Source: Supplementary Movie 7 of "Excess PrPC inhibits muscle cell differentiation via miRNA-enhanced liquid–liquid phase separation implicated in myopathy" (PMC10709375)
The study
The authors study the cellular prion protein (PrP) in skeletal muscle cells, including how it is distributed in living cells and whether microRNAs affect its behaviour. They use C2C12 mouse myoblasts.

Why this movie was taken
It appears to belong to a photobleaching (FRAP) experiment, with a companion movie made without microRNA. Living C2C12 cells stably express wild-type mouse PrP tagged with mCherry (red); the figure legend says the tag also carries Cry2, a blue-light-responsive protein, while the movie legend does not. Cells were transfected with 10 µM miR-214-3p (not visible here) for 30 min and given a 10 s laser excitation. A spot was bleached with a 561 nm laser and followed by confocal microscopy. The small square is probably the bleached region, but no label says so. Single panel, red channel only. The printed clock runs from 0 to about 2 min 9 s; the methods state one image every 5 s, but the file seems to hold more frames than that. Scale bar 2 µm.

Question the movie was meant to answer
How does the red PrP signal behave over time, in the marked spot and elsewhere, in cells given this microRNA?

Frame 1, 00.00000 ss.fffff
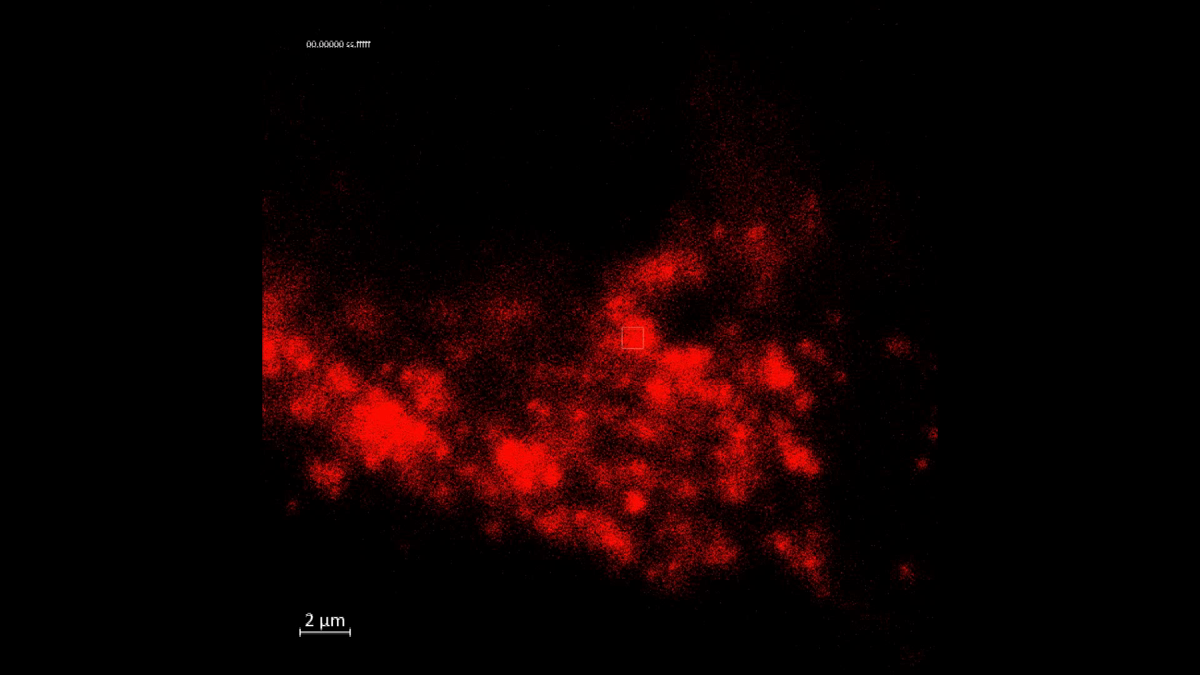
The mouse prion protein in this C2C12 myoblast is already unevenly distributed, concentrated in clusters against a dimmer, grainy pool. PrP normally passes through the ER and Golgi, reaches the cell surface on a GPI lipid anchor and cycles through endosomes to lysosomes. Its flexible N-terminal half can bind nucleic acids, and in other work PrP and RNA can condense together. Here mCherry reports where tagged PrP is, while miR-214-3p is unseen. If the tag carries Cry2, blue light could also drive clustering, so clusters alone would not show a microRNA effect.

The clusters range from puncta under 1 µm to irregular masses about 3 µm across, many touching or merging into one another. They could be condensates, gel-like aggregates or packed endosomes, lysosomes and Golgi membranes; one image cannot separate these. The brightest look saturated, so modest changes inside them could be missed.

The small square, under 1 µm wide, sits on a cluster that is still bright, so if it marks the target, bleaching has not yet visibly occurred. Bleaching will test exchange: mobile PrP should refill the spot from its surroundings, whereas immobile or membrane-enclosed PrP should leave it dark, unless whole vesicles move in.

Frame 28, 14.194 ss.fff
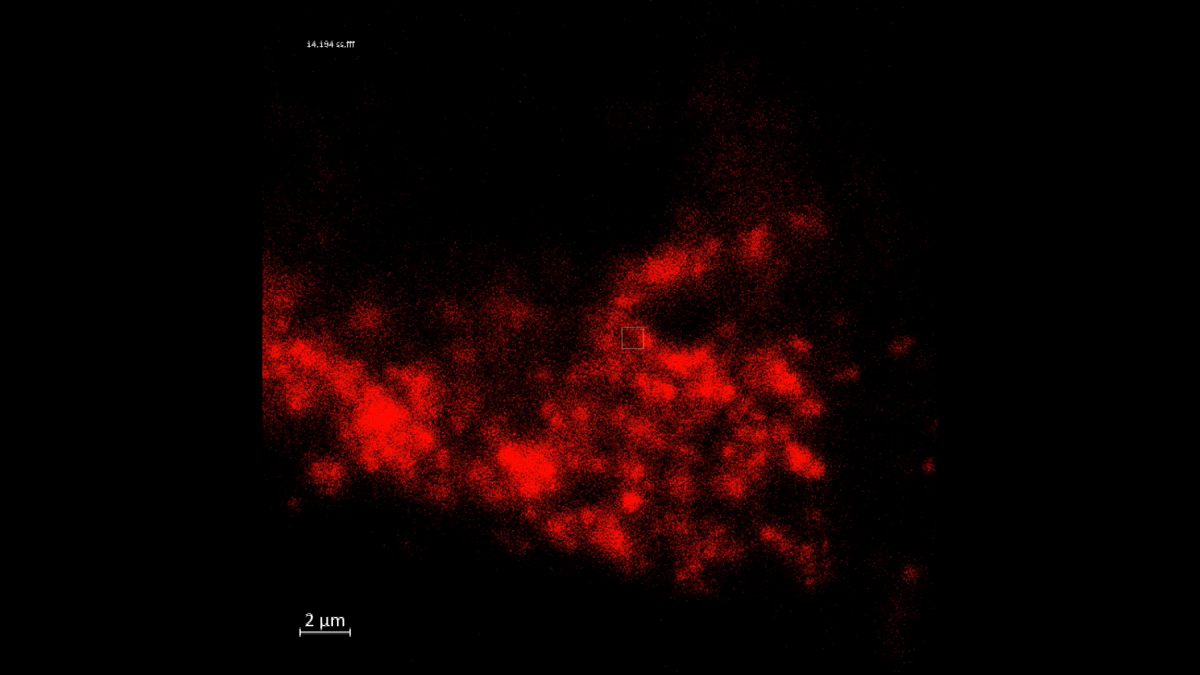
Tagged PrP in the marked cluster has lost its fluorescence and has not clearly regained it. The cluster was bright at time zero, dim by 4.6 s and still dim at 14.2 s, while neighbouring masses stayed bright. This fits local photobleaching of mCherry, with the PrP itself probably still in place.

The loss reaches beyond the square across most of the cluster. PrP may have mixed through it during the bleach, or the laser's halo may simply have bleached it too. Either way, little bright PrP remains inside to refill the spot, so recovery must come from outside. Freely diffusing protein would usually cross this distance within seconds, so the delay suggests slow exchange or a membrane barrier, though it is still early.

Elsewhere, clusters shift by fractions of a micrometre in differing directions, and the mass beside the bleached one changes outline. Vesicle transport or deformable assemblies could both do this, or movement through the focal plane.

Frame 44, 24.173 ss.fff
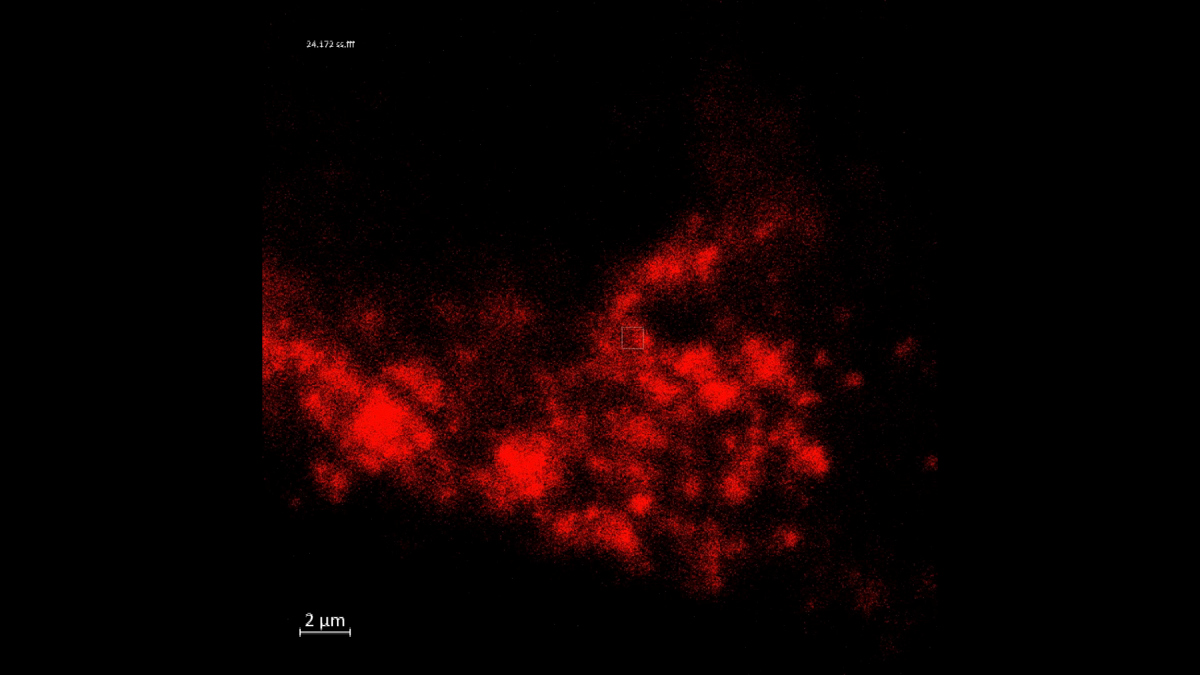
Tagged PrP returns only slightly to the bleached spot: its signal rises from about 47% of the pre-bleach level at 14.2 s to 56% at 24.2 s, although bright PrP masses lie within a micrometre or two. Most of the gain lies on the side beside the PrP-poor oval, where a bright patch overlaps the spot's edge, so movement of a PrP structure explains it at least as well as molecular exchange. Freely diffusing PrP should have refilled so small a spot evenly by now. Either membrane-enclosed PrP or a tightly bound assembly would fit the incomplete return.

Whole PrP structures keep moving. The mass beside the bleached cluster resolves into more separate, rounded bodies, and a neighbouring mass becomes more compact as it shifts nearly a micrometre. Liquid droplets in contact would tend to fuse, so this separation fits touching vesicles better, though focal drift or pulling on a soft assembly could look similar. At roughly 0.1 µm/s or less, net displacement is slower than typical sustained motor runs, suggesting tethered or crowded structures. Without the no-microRNA movie, none of this can be assigned to miR-214-3p.

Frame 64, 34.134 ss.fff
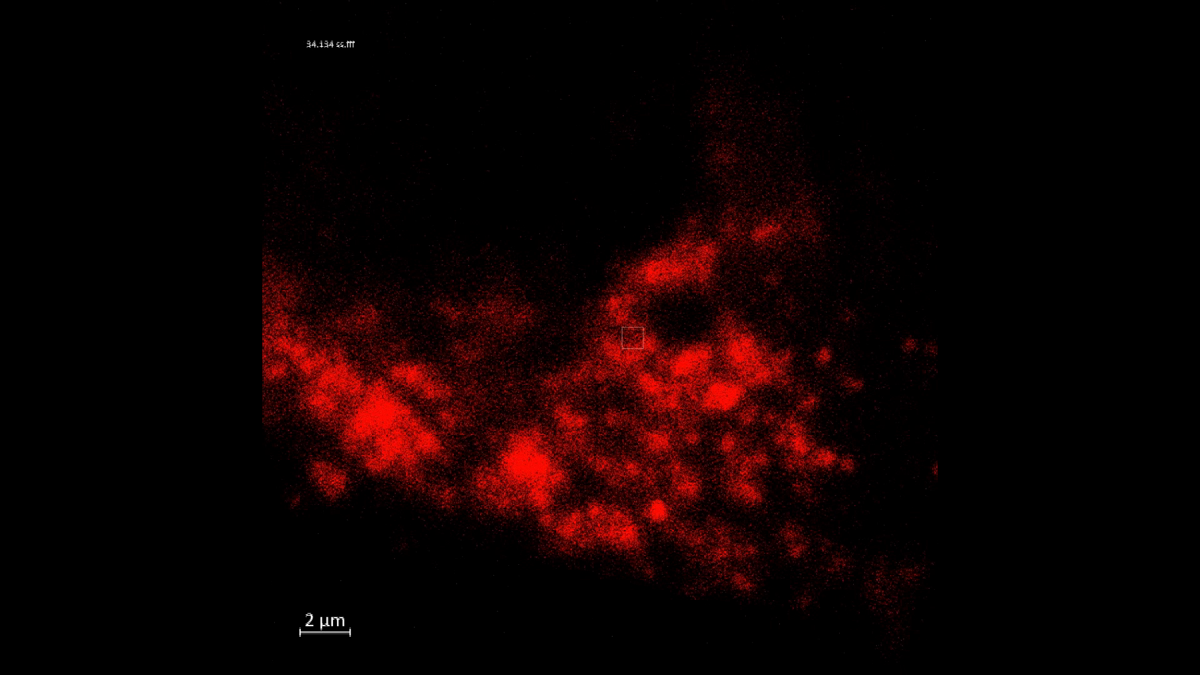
Tagged PrP loses the small gain it had made in the bleached cluster: 34 s into the recording, the marked spot is back to about 48% of its starting signal, weak and grainy beside masses about a micrometre away. As the spot dims at 29 s, a small bright patch stands just outside its edge, and by 34 s that patch is fainter too. A PrP structure crossing the edge, or focal movement, explains this better than steady molecular exchange, which should not reverse. A small, slow recovery could still be hidden.

Around it, PrP structures keep rearranging. One punctum draws away from a larger mass, moving about 0.8 µm in 10 s while becoming compact and bright. A body near the cell's outer edge resolves into smaller ones, and a diffuse central patch becomes separate puncta. Endosome or lysosome traffic would probably do this, though soft assemblies being pulled or shifting in focus remain possible. The clock advances only every 5 s, so the earlier speed is a minimum: brief motor runs and reversals would be missed.

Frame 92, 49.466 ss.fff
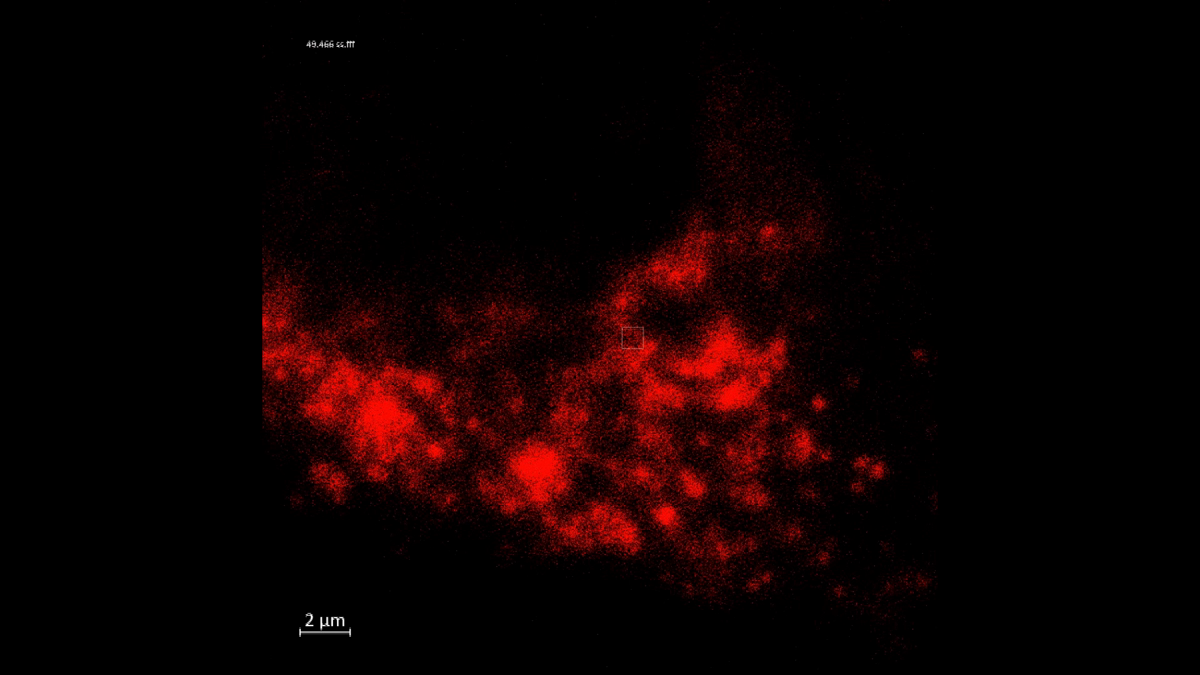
Tagged PrP still does not refill the marked spot: at 49 s it remains weak and grainy, while bright PrP persists at its edge and in masses about 2 µm away. The surrounding dim signal also seems to fade slightly, so acquisition bleaching could hide a small recovery. Slow exchange or membrane confinement remains likely.

Nearby, PrP bodies now come together. Two that were distinct at 34 s lose the gap between them by 44 s, and at 49 s they form one lobed, angular mass. This weakens my earlier case for vesicles, which rested on separation. Yet the mass does not round up, so clustered vesicles, slow gel-like fusion or overlap in depth all fit. The PrP-poor oval beside it narrows, perhaps a PrP-excluding organelle being squeezed or leaving focus.

Toward the cell's periphery, a punctum that had already begun to separate from a larger body becomes free and nearly twice as bright at 39 s. By 44–49 s, dimmer puncta occupy nearby positions up to about 1 µm farther out. Endosome fission or separation of touching vesicles would probably explain this, but sampling every 5 s leaves their identity uncertain.

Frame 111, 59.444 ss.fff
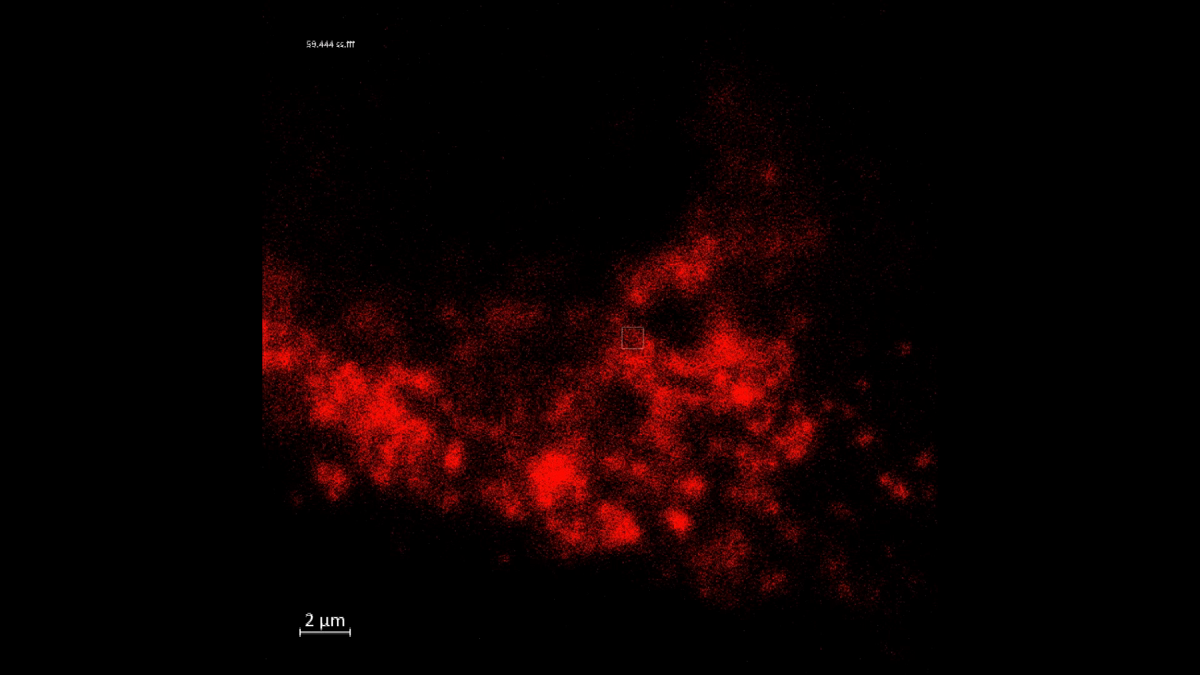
Tagged PrP still does not clearly refill the marked spot. Bright PrP persists just beyond its edge, on the side facing the cell body, but inside the spot the signal stays weak at 54 and 59 s. Because nearby structures have shifted by up to about 0.7 µm, close to the spot's width, the spot may no longer hold only the originally bleached PrP.

The PrP masses loosen rather than round up: the lobed one spreads around a small bright body, and a large distant mass loses its compact core. This fits shifting vesicle clusters or a soft gel better than relaxing liquid droplets, though focal movement could contribute. Several bodies move toward the periphery while others stay put or go the opposite way, so stage drift alone cannot explain it.

The PrP-poor oval has reopened, so its earlier narrowing was temporary, and a second gap opens nearby. Organelles lacking PrP are probably moving through the crowded cytoplasm.

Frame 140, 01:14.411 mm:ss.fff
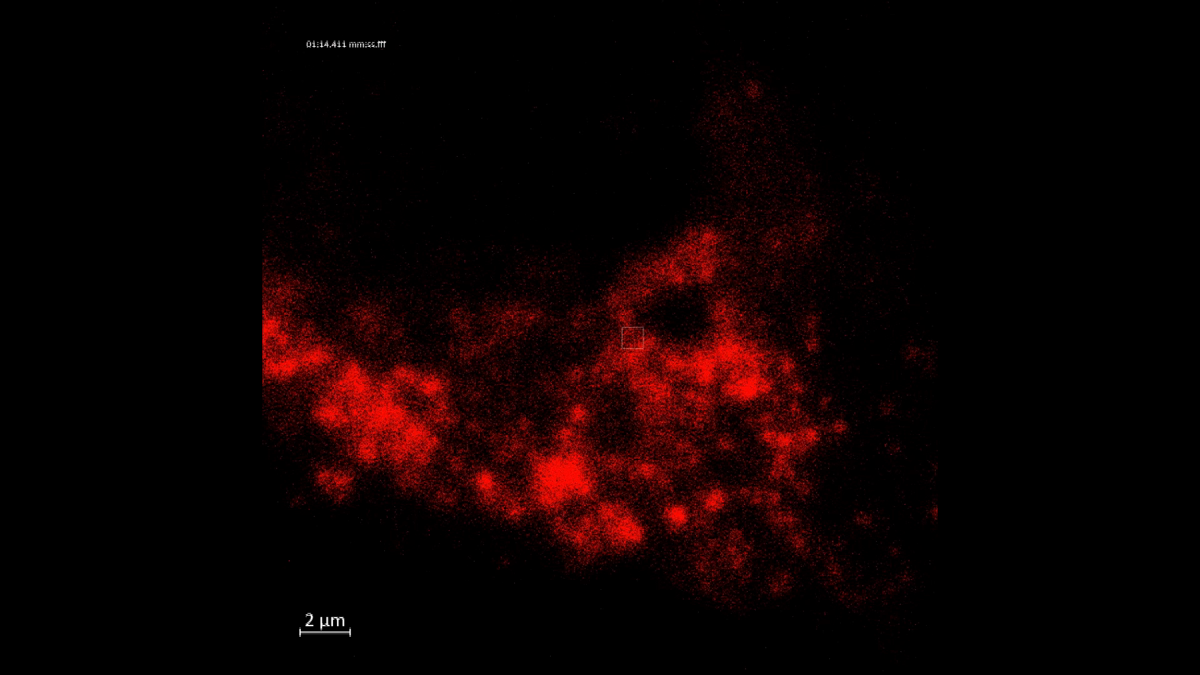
Some PrP puncta now behave like cargo on tracks, while the large masses creep by less than 0.5 µm. In the thin extension, a faint punctum moves about 3 µm away from the main PrP-rich region in 15 s, advancing in the same general direction at every sample at 0.2–0.3 µm/s. Another travels about 1.6 µm toward a large bright mass, and a peripheral pair shifts outward until it reaches the edge of the imaged area. These differing directions argue against stage drift. Microtubule motors probably carry PrP in endosomes or secretory vesicles, as kinesin-1 and dynein carry PrP vesicles in axons (PMC8310152), although condensates can hitchhike on membranes. My earlier view that movement was mainly slow and tethered therefore does not hold for these small puncta.

The PrP-poor oval, about 2.5 µm long, lengthens only slightly. Between the marked spot and the farthest large mass, the dim PrP pool loses about a third of its signal, far more than the general fading, so PrP is leaving that region or an excluding structure is entering focus. The marked spot reaches its lowest level at 1:04–1:09, about 36% of its starting signal, then regains some by 1:14; adjoining PrP moving across its edge could explain this.

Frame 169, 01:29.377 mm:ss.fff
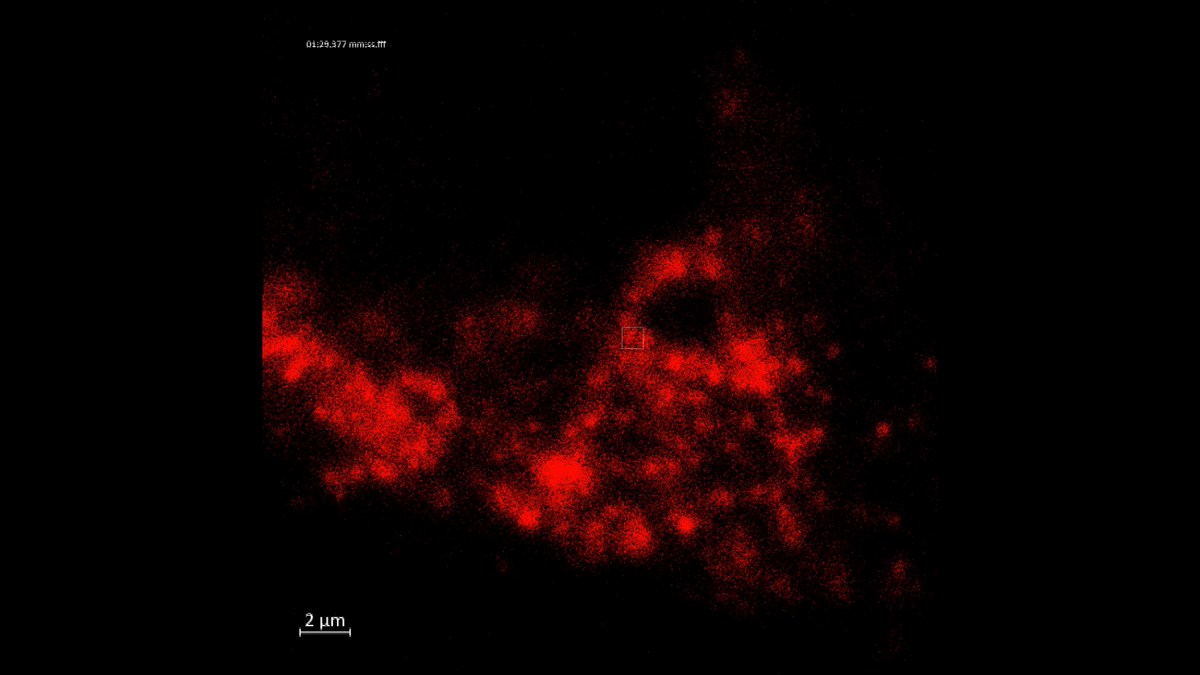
Tagged PrP now partly reoccupies the marked spot, reaching about 63% of its starting signal, though more dimly than the nearby masses. The rise begins on the side away from the PrP-poor oval and accompanies a PrP band that sharpens around the oval and crosses the spot. Bodies moving in with this rim probably account for it, although slow molecular exchange could add to it. Since the spot now holds different structures, this gain should not be read as a clean FRAP recovery.

Cargo-like transport continues. A bright punctum travels about 2.3 µm along the cell margin, keeping its direction and passing the large mass it had seemed to approach, so contact does not automatically lead to fusion. A peripheral punctum moves outward by about 1.7 µm. The one in the extension advances about 1.4 µm but nearly stalls midway, which suits motor-driven endosomes or secretory vesicles that pause on tracks.

Between the marked spot and the large mass, small PrP bodies, some forming a line, fill part of the gap that had opened there. On the far side of this line the dim pool keeps thinning, by another third. PrP bodies may be collecting along the edge of an excluded organelle, or sharing a track.

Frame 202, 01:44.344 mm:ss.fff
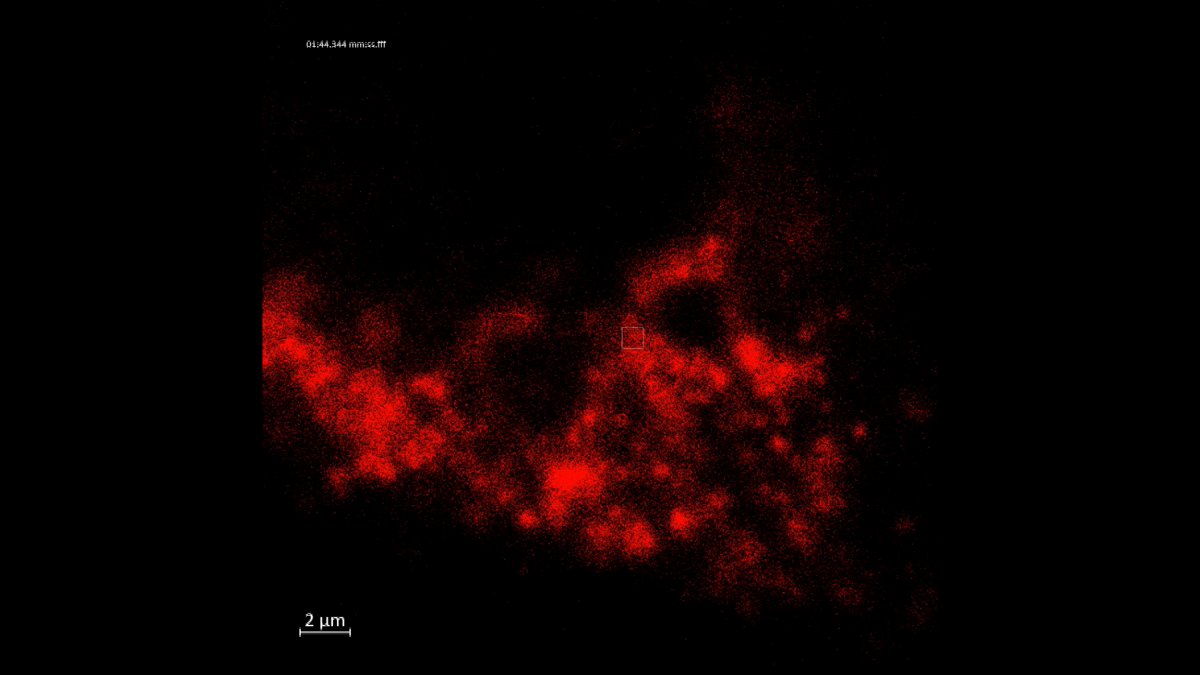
Tagged PrP in the marked spot does not keep rising: it falls from about 63% to 57% of its starting signal. The oval's rim beside the spot draws back about 0.6 µm over the same time, so the earlier gain looks like PrP structures drifting across the spot, rather than sustained exchange refilling it, though acquisition bleaching could offset a slow recovery.

A second PrP-poor area, more than 3 µm across, is now clearly outlined between the marked spot and the farthest large mass. Its dim PrP has dropped to about a quarter of the level at 59 s, while an arc of PrP and a line of small bodies border it. Probably a large excluded organelle, such as a vacuole or the edge of the nucleus, has come into this plane and pushed PrP carriers aside, though focus alone could reveal it. The smaller oval shrinks to roughly 2.5 µm and becomes rounder. Next to it, a compact PrP mass lengthens into two lobes, which suits clustered vesicles or a soft, pulled assembly better than droplets relaxing toward spheres.

Transport is selective. One peripheral punctum moves about 0.9 µm inward in successive steps, while bright margin puncta barely shift, as expected if membrane cargo alternates between motor runs and tethering.

